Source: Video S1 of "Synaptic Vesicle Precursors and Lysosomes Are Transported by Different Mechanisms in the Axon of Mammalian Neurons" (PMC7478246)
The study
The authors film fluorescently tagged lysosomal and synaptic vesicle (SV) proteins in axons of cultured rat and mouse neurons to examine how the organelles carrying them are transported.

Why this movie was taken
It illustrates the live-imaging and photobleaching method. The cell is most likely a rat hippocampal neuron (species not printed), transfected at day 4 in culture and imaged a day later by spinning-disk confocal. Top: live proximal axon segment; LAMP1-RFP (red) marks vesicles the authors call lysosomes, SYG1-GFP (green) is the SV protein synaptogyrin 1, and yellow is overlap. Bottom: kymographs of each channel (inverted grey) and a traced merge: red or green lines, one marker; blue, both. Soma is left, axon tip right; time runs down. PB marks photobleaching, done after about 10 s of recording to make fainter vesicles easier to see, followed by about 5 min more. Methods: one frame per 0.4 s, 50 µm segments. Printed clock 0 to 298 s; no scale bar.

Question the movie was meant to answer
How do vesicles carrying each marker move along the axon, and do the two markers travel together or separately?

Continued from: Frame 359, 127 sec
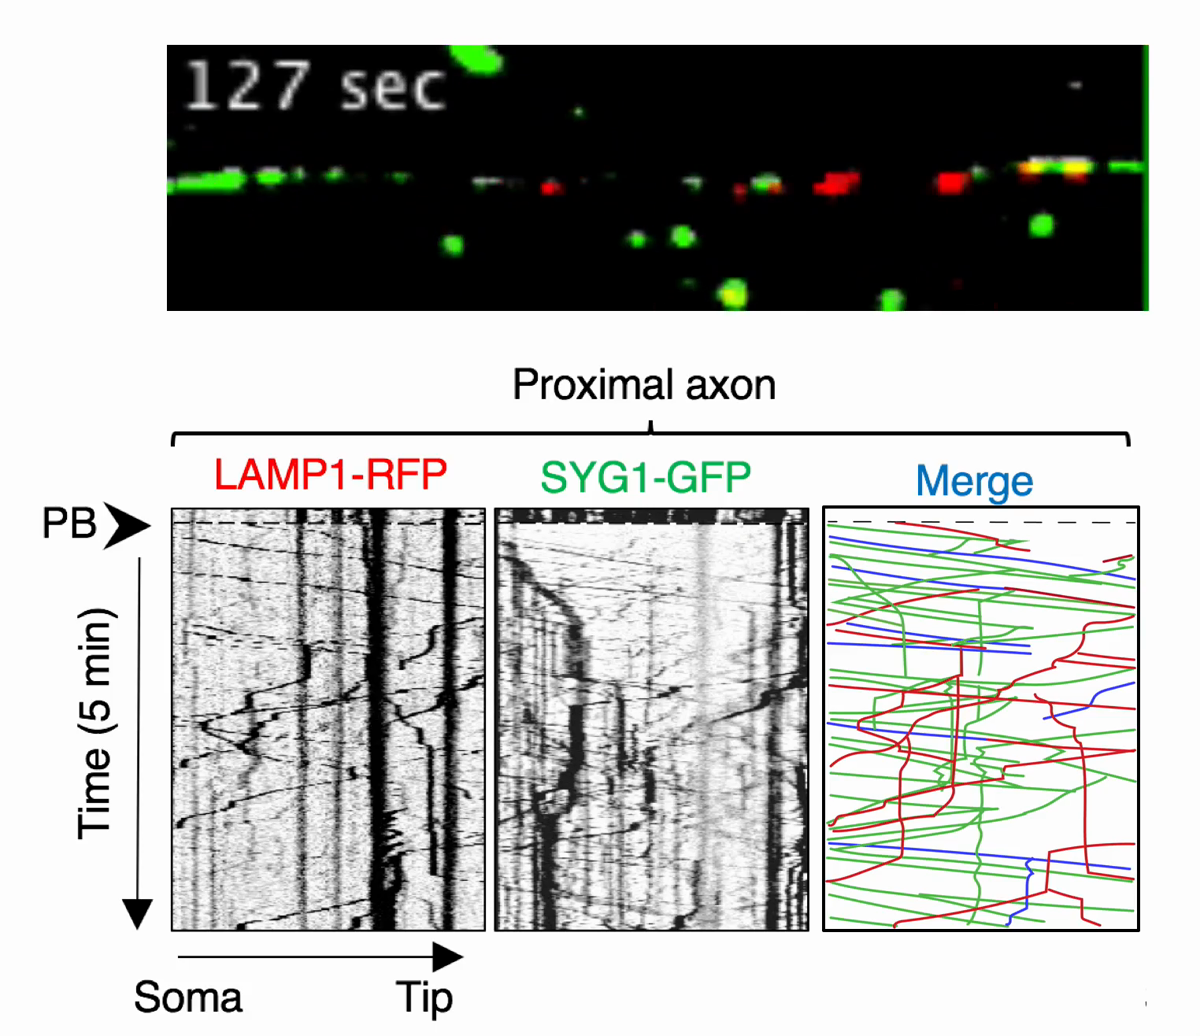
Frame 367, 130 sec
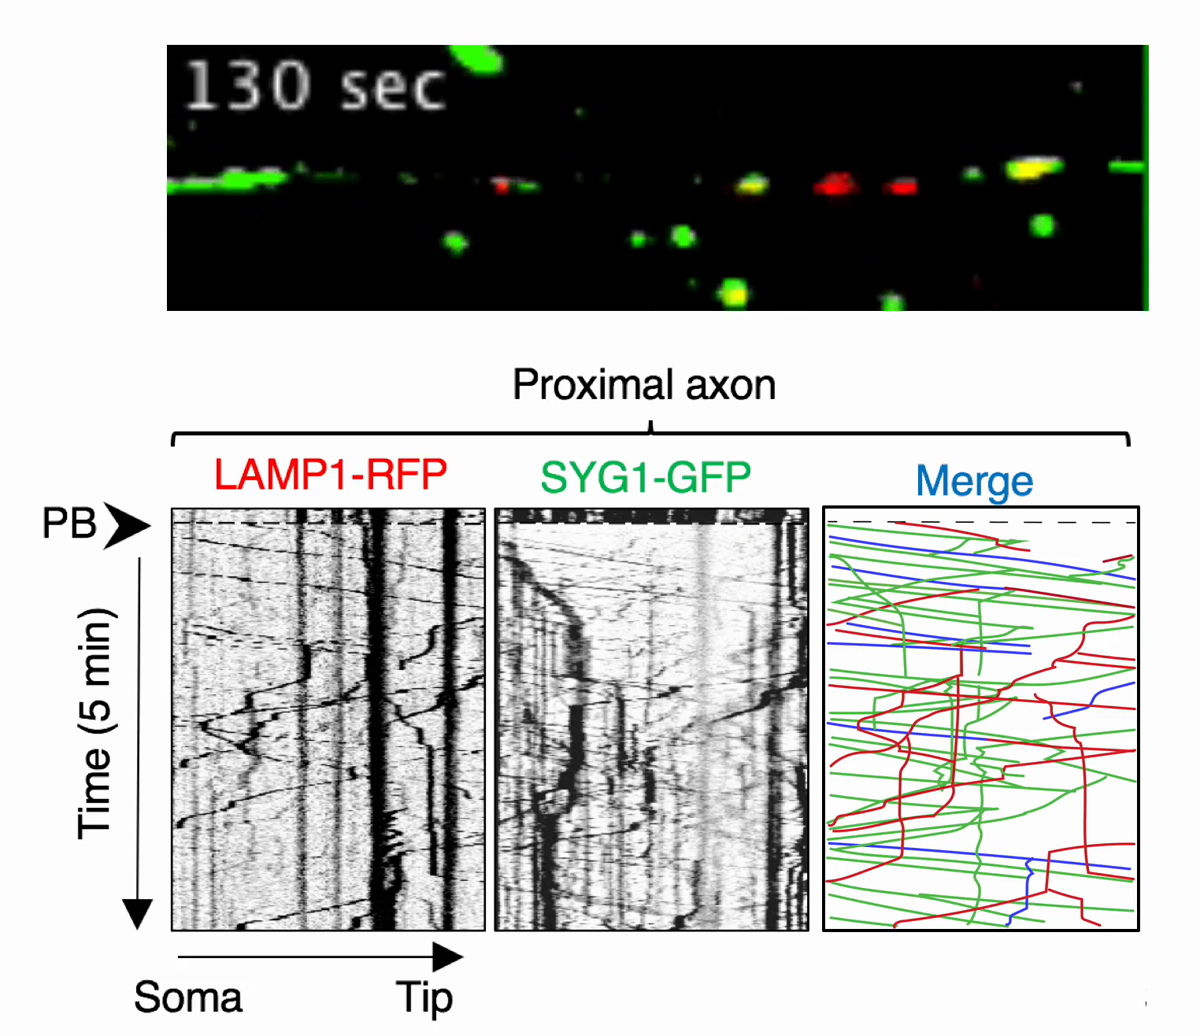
Dynein is probably winning on several carriers at once. The LAMP1-only spot between the swellings jumped about 2 µm (50 µm scale) toward the soma within a second, then nearly stopped short of the main swelling. This stop-and-go somaward motion suggests it came from the distal axon, a source I had left unresolved.

The reversing LAMP1 carrier kept heading for the soma, about 2.5 µm net, apparently passing a SYG1 patch that shifted roughly 2 µm tipward. Their brief overlap was therefore probably an encounter between separate organelles driven in opposite directions. That patch may be all or part of the SYG1 cluster I called stalled; the kymograph shows a tipward branch about now.

At the last swelling, LAMP1 and SYG1 condensed together toward its soma side, which strengthens the case for the traced two-marker carrier. On the soma side of the main swelling, LAMP1 now coincides with a SYG1 spot it had flanked, but one sighting cannot show shared membrane.

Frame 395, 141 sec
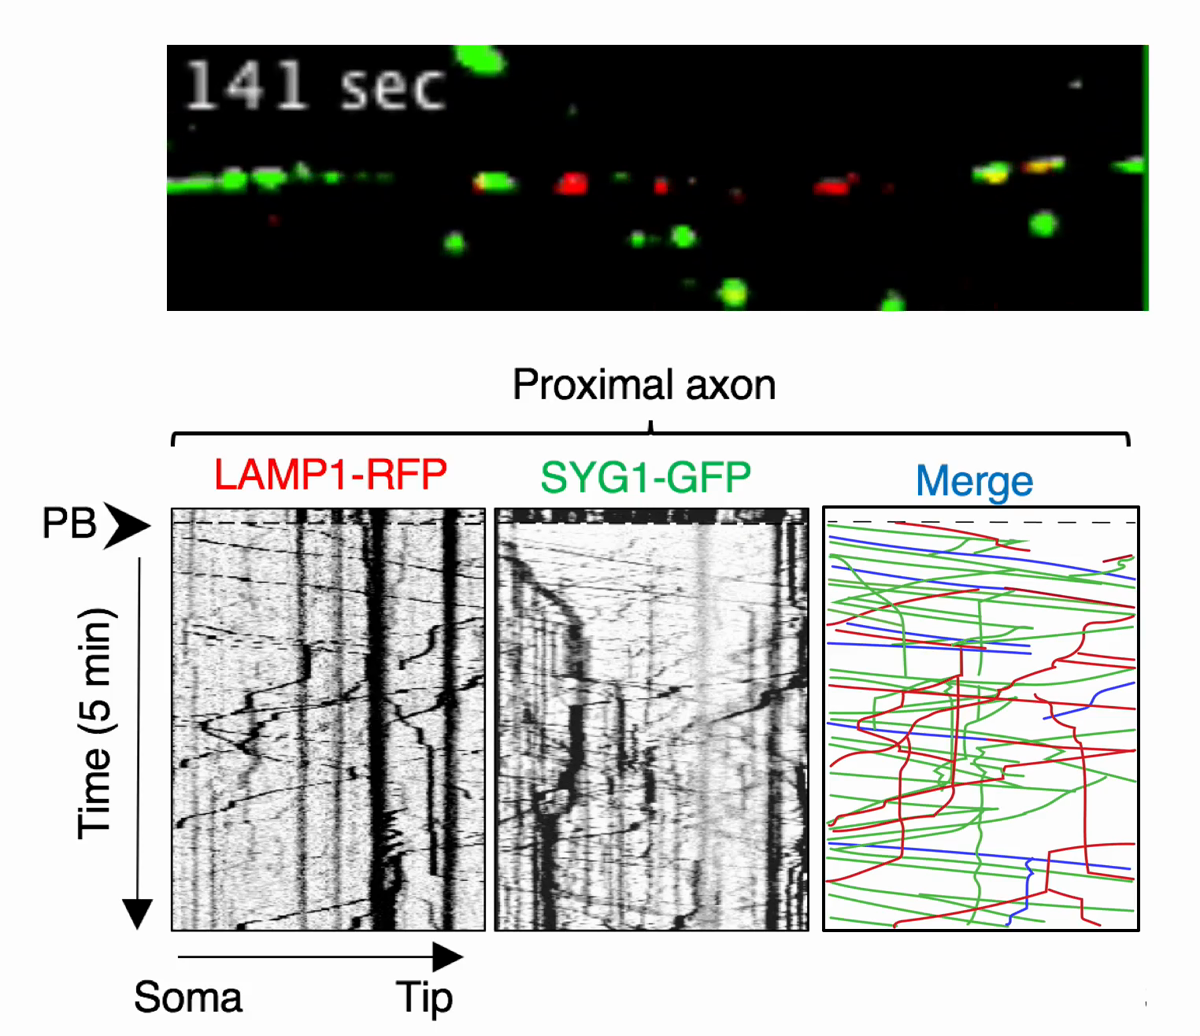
Dynein is probably driving a small convoy toward the soma, its members not tightly bound together. SYG1 that coincided with LAMP1 beside the main swelling pulled ahead within about 3 s while LAMP1 lagged, so that overlap was more likely an encounter than shared membrane. The SYG1 carrier covered about 13 µm in 10 s, roughly 1.3 µm/s on the assumed 50 µm scale. It then stopped where the slow SYG1 patch had stalled, so SYG1 there abruptly became about three times brighter; most of that patch's SYG1 is now newly arrived cargo.

The LAMP1 carrier from the tip side merged with the main swelling, and LAMP1 then emerged on its soma side. Two LAMP1 spots bunched there briefly before running somaward, the leading one at about 1.6 µm/s over the last 4 s. Which spot crossed the swelling is unresolved, but the parked LAMP1 stayed put, so the swelling slows traffic without blocking it.

The earlier reversing LAMP1 carrier has paused again, and the SYG1 carrier has just caught up with it. Near the last swelling, LAMP1 and SYG1 now overlap in a spot about 2 µm further somaward, consistent with co-transport, although resident SYG1 lay close by.

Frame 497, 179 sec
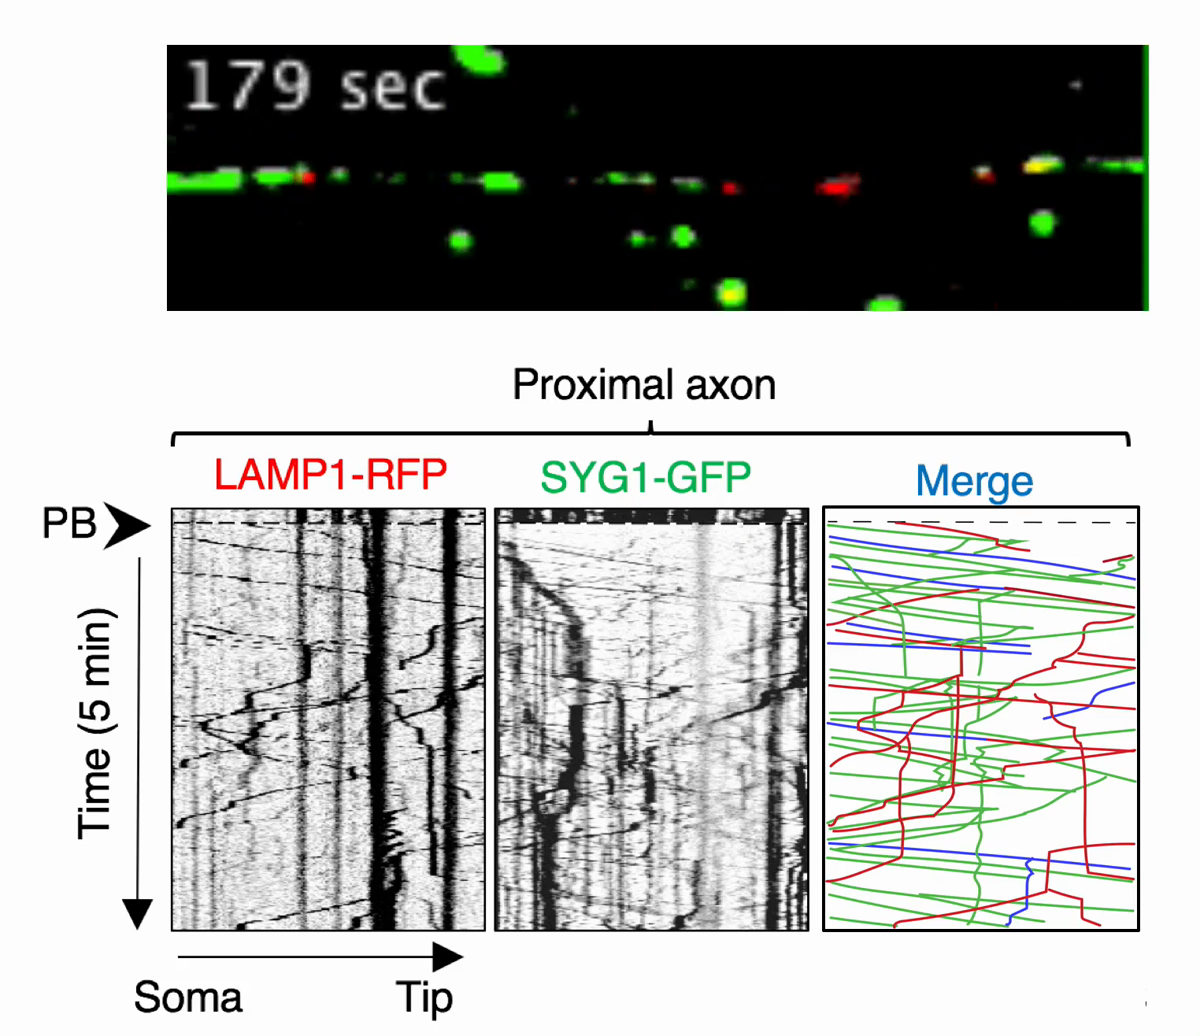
Dynein is probably carrying a single carrier that holds both proteins. Overlapping LAMP1 and SYG1 left the soma side of the last swelling and moved about 4 µm somaward by 147 s, at about 0.6 µm/s (50 µm scale), their centres staying within a few tenths of a micrometre. A LAMP1 carrier creeping tipward from the main swelling stayed separate until 147 s, so it does not explain the pairing. This joint run across otherwise dark axon is much stronger evidence of co-transport than an overlap. The creeping carrier probably became the LAMP1 spot paused just short of the last swelling since about 168 s.

The convoy's leaders reached the SYG1-rich soma-side strand by 147–154 s, and a trailing LAMP1 carrier met the large SYG1 patch and overlapped it until about 160 s. Kinesin probably drove another LAMP1 carrier out of that patch, about 13 µm tipward between 161 and 167 s, to the main swelling. LAMP1 also lingered on the patch's soma side. One spot then ran somaward, while LAMP1 crossed to the tip side at about 175 s and is now a few micrometres beyond. Identities are uncertain there, as the V-shaped kymograph track suggests, but the patch did not shift, which favours separate organelles passing. SYG1 has begun collecting in the bleached middle.

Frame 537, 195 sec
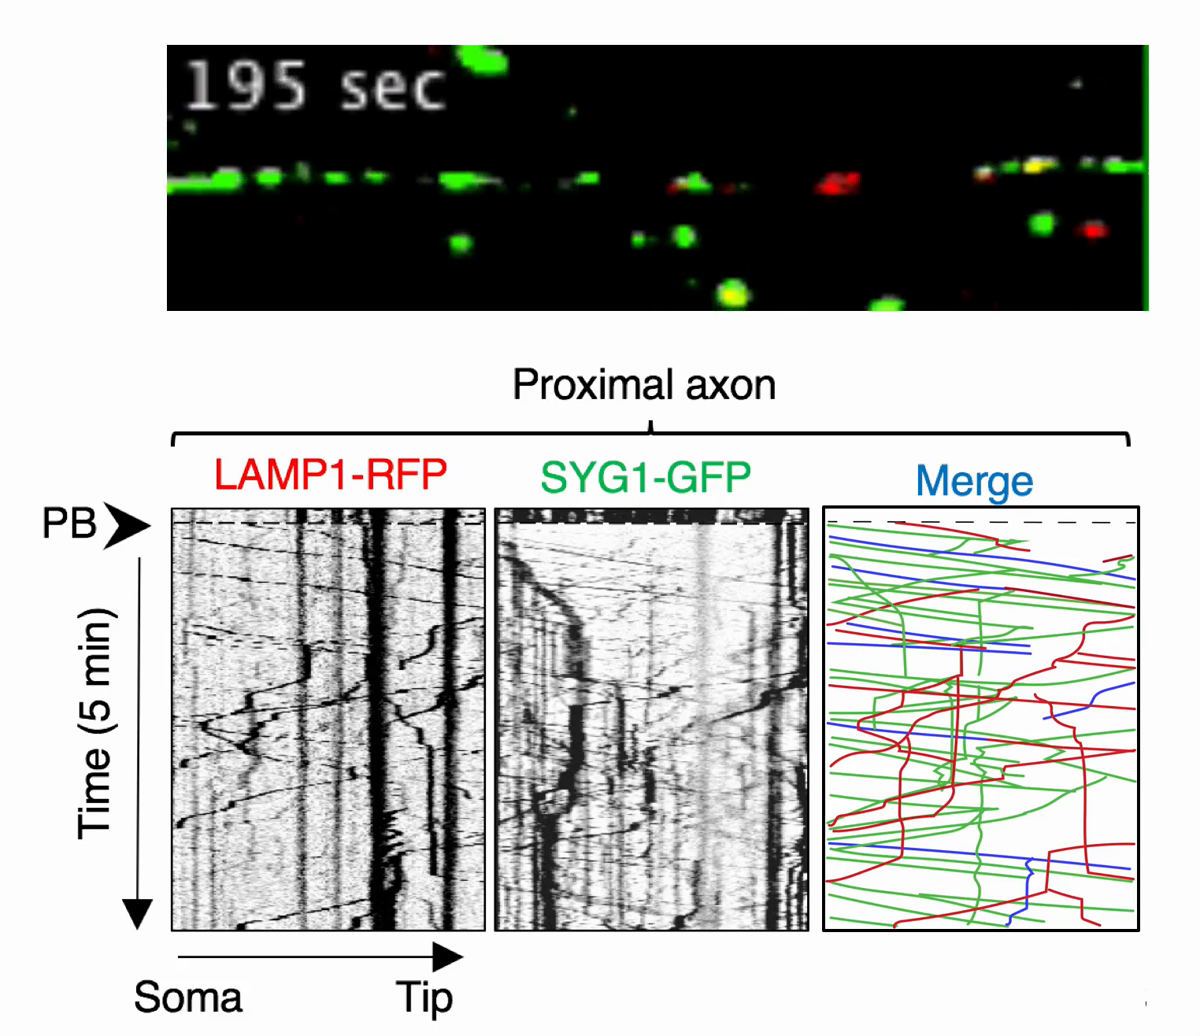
Dynein is probably still driving LAMP1 carriers to the soma, and the large SYG1 patch is now moving the same way. It slid somaward by about 1.5 µm in 16 s (50 µm scale), near 0.1 µm/s, much as its thick kymograph track bends back. Much of this SYG1 arrived earlier in a fast somaward carrier, so such slow movement probably reflects opposing motors, frequent pauses or tethering rather than a slow motor. LAMP1 does not travel visibly with it.

The LAMP1 carrier lingering beside the soma-side strand ran through SYG1-rich axon at about 1 µm/s between 183 and 187 s and left at the soma edge by about 195 s. Its overlaps there were probably passing encounters.

Another LAMP1 carrier paused for about 7 s between the main swelling and its faint resident LAMP1 neighbour, then ran about 4 µm somaward in the last 3 s. It passed a SYG1 spot that stayed put, which favours separate organelles. Its origin is ambiguous: the LAMP1 spot beyond the large patch had run on tipward almost to here by 182 s, but another LAMP1 carrier had come in from the distal axon at 172–174 s. The LAMP1 carrier short of the last swelling remains paused. Off the axon's line beyond that swelling, a larger LAMP1 organelle has appeared.

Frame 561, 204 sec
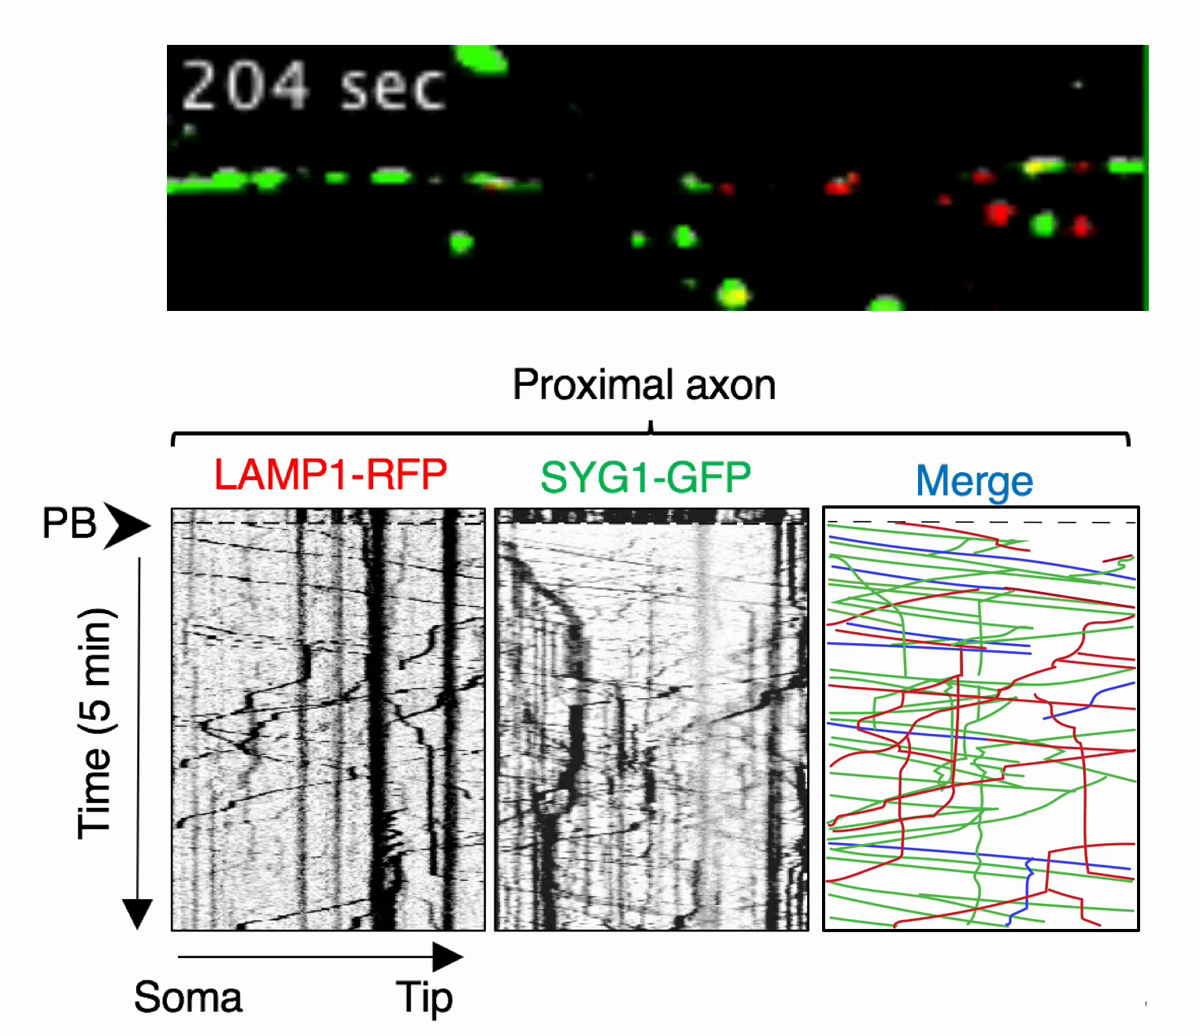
Motors have probably broken up the large SYG1 patch, suggesting it was a cluster of carriers rather than one organelle. At about 199 s it separated into two: one part ran about 3.5 µm somaward by 202 s (50 µm scale), near 1 µm/s, then paused, while the other stayed slightly tip-side of the original place. The kymograph track also forks about now. The part that left may simply be the somaward carrier that had stopped at this patch about a minute earlier resuming its dynein-driven run.

The LAMP1 carrier kept running somaward, about 9 µm in 9 s, passing another small SYG1 spot, which also stayed put. It now overlaps the SYG1 left behind, but the split began while LAMP1 was still several micrometres away, so its arrival did not trigger it. The overlap is too recent to show shared membrane.

Off the axon's line, the large LAMP1 organelle advanced about 5 µm obliquely toward the axon. It overlapped a stationary SYG1 spot at about 198 s and left it behind, so that was an encounter. A second LAMP1 organelle now follows on nearly the same line. A small LAMP1 spot has emerged on the tip side of the last swelling, origin unresolved, and the carrier paused just short of that swelling remains there.

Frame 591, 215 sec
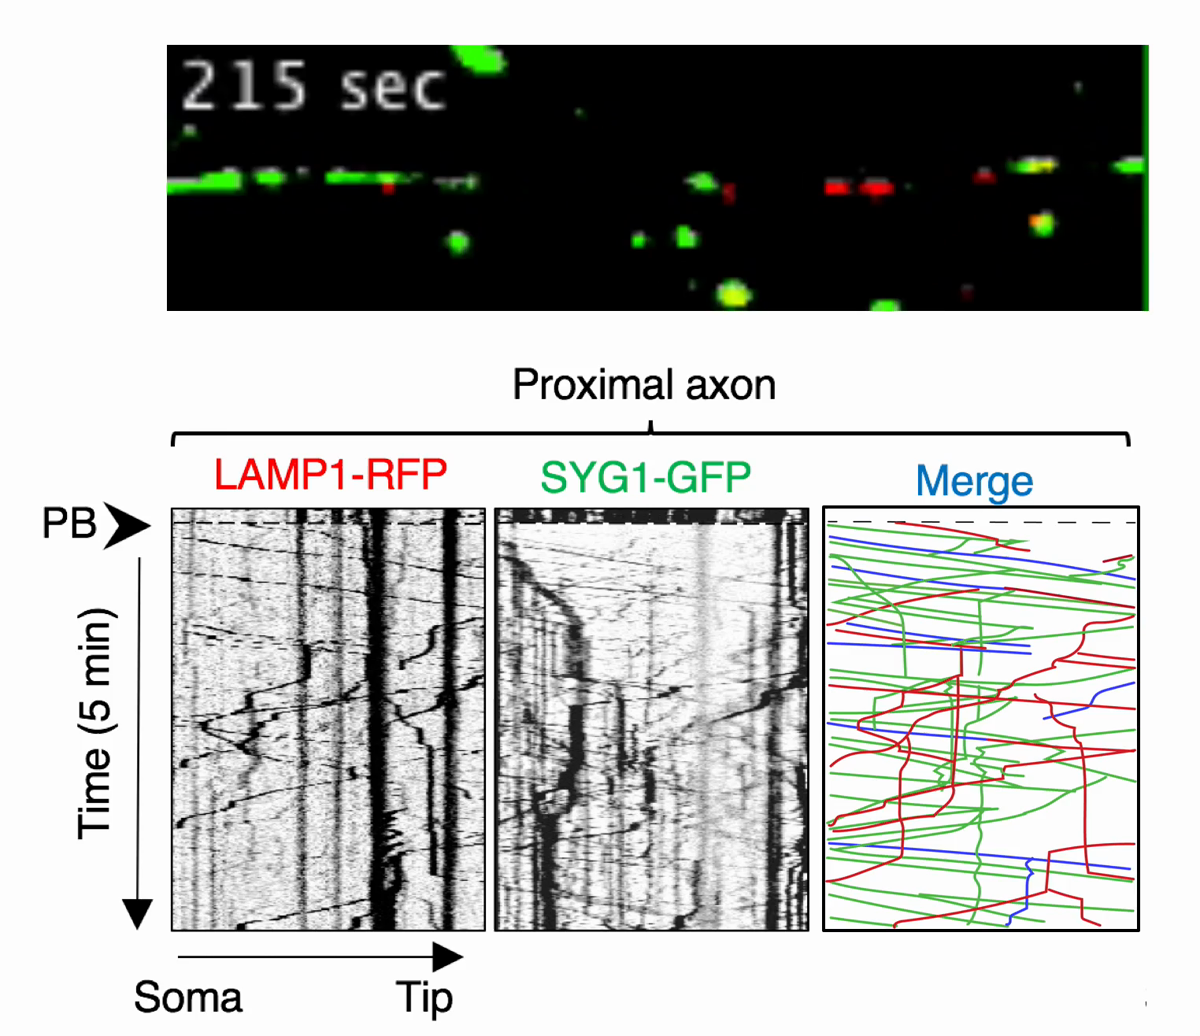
A large LAMP1 organelle has probably been carried into place beside the main parked swelling along a track oblique to the axon; the movie does not show which motor moved it. It barely moved for about 4 s, then ran obliquely at about 0.8 µm/s (50 µm scale) and now lies on the axon's line. A short side branch, a crossing neurite or a bend in the axon could explain the path, so whether it belongs to this axon is unproven. The LAMP1 kymograph gains a wavering track at this position about now. The second LAMP1 organelle behind it has stopped over the stationary SYG1 spot.

In the axon, the LAMP1 carrier left the remaining SYG1, paused from about 208 to 212 s, then moved on, about 6 µm in all. Its overlap was therefore probably a passing encounter, although it briefly coincided with SYG1 again and now touches the portion that broke away. The SYG1 left behind also drifted somaward, closing on that portion, so the split parts may be gathering again. The small LAMP1 spot beyond the last swelling was gone by 206 s, so its direction is unknown. The carrier short of that swelling remains paused.

